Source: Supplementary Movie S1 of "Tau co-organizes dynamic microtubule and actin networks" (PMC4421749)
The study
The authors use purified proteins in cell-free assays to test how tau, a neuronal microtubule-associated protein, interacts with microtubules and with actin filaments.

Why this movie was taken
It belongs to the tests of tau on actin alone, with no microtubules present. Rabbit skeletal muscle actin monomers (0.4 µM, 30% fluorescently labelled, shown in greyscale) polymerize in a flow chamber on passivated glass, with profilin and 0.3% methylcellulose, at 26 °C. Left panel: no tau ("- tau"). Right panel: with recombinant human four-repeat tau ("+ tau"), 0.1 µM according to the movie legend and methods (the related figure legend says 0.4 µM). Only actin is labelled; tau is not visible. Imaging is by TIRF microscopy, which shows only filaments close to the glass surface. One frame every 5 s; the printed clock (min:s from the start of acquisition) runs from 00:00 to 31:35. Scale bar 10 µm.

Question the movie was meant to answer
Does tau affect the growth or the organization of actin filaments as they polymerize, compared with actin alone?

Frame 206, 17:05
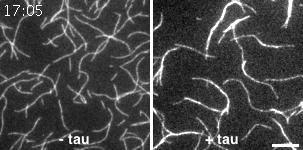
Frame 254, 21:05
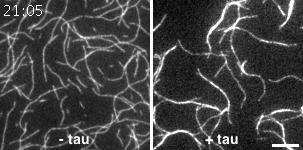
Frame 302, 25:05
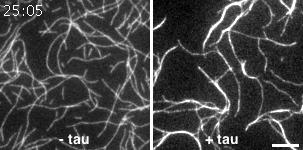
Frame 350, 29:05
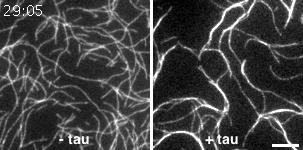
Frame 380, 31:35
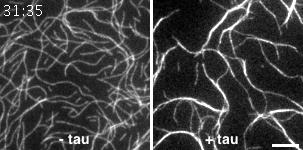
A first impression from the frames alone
Short contacts let go within seconds while long overlaps almost never separate. Seen (earlier notes): one tip released and rebound a bundle several times between 18:05 and 19:35, about ten seconds or less at a time, while the arch stayed zipped from about 15:45 to the end. Established (cited in the summary): tau binds actin through several short segments, and at least two are needed to bundle. Inference: individually weak bridges add up, so contact lifetime should rise steeply with overlap length. This would make bundling switch-like. Few events were followed.

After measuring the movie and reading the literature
Actin contacts flicker with tau; cause unproven
At one contact followed frame by frame, a tip of a tau-linked actin bundle let go of its neighbour four times for 5-20 s each and regripped it, but longer overlaps outlast shorter ones without tau as well, so this movie does not show a tau switch set by overlap length.

The tests the claim most needs, a tau titration, tau with fewer repeats on actin alone, and direct pulling, cannot be run here. Those that could be run do not support a steep, tau-specific dependence of contact lifetime on overlap length.

What is seen is narrow. At the one node measured, the arch's lower tip released the left filament four times between frames 224 and 243, for 5-20 s each, and regripped it. A dark gap is visible in the clearest cases, and drift or repeated frames do not explain it. The node was otherwise joined for at least 100 s before the flicker and for all 134 frames from 244 to 377.

Does length explain this? At the node, partly: release followed 4 of 77 joined frames with overlap under 3 px and 0 of 87 with more. That favours the first reader, and corrects my earlier impression that the late contact stayed near-point. But these are four releases in one sequence. Against it, the first 100 s hold had a median overlap of only 2.5 and then 0.5 px, the latter no longer than many flickering frames.

Across the fields, longer overlaps persist more in both chambers: at 30 s, 0.42 to 0.68 without tau and 0.64 to 0.93 with it. A similar trend appears with fascin and in all four S6 panels, with microtubules present. Among new overlaps in the tau chamber, 5 of 10 longer ones and 15 of 61 shorter ones lasted 120 s (p=0.13); without tau it was 22 of 80 and 47 of 310 (p=0.013). Three of the five tau survivors appeared within two frames, possibly a threshold step. The tau sample is too small to exclude a length effect, and the effect is not peculiar to tau. Tau raises persistence overall, though for new short overlaps the gain is clear early (0.29 against 0.05) and small later (0.24 against 0.19).

The mechanism is untested: tau is invisible. My alternative, that reach and restraint of the partner decide, is also unsupported: the node held while its partner was free, released after it was captured, and my reach measure failed. Methylcellulose at 0.3% may add attraction in both chambers.

The paper reports progressive and dose-dependent bundling, with no contact lifetimes in what was read. The nearest work, on fascin, already describes transient and stable connections and a minimum overlap resisting separation. What remains new is one reversible release-and-regrip node with tau. Low interest.

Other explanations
1. Many weak tau bridges adding up with overlap length (first reader). For: 4 of 77 against 0 of 87 release frames; 5 of 10 against 15 of 61 survival; more overlap in the long hold than in the flicker. Against: the tau birth-length test is not significant (p=0.13, rho p=0.40) while the no-tau one is (p=0.013); a 100 s hold at median 2.5 then 0.5 px; the trend exists without tau. Bridges are invisible. About 20%.
2. Reach and restraint of the partner set lifetime. For: long holding begins soon after the left filament's far side joins another filament, about 238. Against: it was held 100 s in 204-223 with that side free, and released at 242-243 after capture. My overhang measure failed (it reads 3 px or more in 20 of 20 frames of 224-243, including detached ones), so reach is untested. About 10%.
3. Tip leaving the TIRF layer. For: tips dim in some gaps. Against: in 224-225 and 228-229 tip and filament are both visible with a dark gap between. About 5%.
4. Methylcellulose crowding or measurement bias as the whole length trend. For: 0.3% exceeds a reported 0.2% bundling threshold (9.5 µM actin); a no-tau node stays near one place in 180-318; crossings and parallel overlaps are mixed, field densities differ. Against: same methylcellulose without tau gives no thick bundles; noise alone excluded. About 5% alone; likely contributes.

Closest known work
Nearest: PMC9479110 (opened), fascin and actin by TIRF: zippering after angled encounters, transient and stable inter-bundle connections, and a suggested minimum overlap needed to resist separation. Same: short-lived against stable contacts, overlap as stability. Differs: fascin; their transient links end in breakage near the link rather than release and regrip. Left as new: release and regrip at one tau-actin node, nothing more.
PMC5719408 (opened): tau binds actin by several short helices, dynamic and multivalent, two needed to bundle; no filament-pair lifetimes in passages read.
PMC8319318 (opened): anillin; overlaps lengthen and sliding slows with overlap. Same principle, different protein and measurement.
PMC2443286 (opened): methylcellulose bundles actin without crosslinkers; a confounder.
PMC4421749: the source.

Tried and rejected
First gap measure was limited by the dim left filament; replaced. My earlier judgement that the contact stayed a near-point crossing through 244-300 was by eye; measured overlap there is 2.5-5 px, so I withdraw it as a counterexample. My earlier reach-and-restraint explanation is contradicted by frames 204-223 and 242-243, and the overhang test failed. An S6 run crashed and was redone. Needed but impossible here: tau titration with actin alone, repeats without microtubules, optical-trap pulling, visible tau.

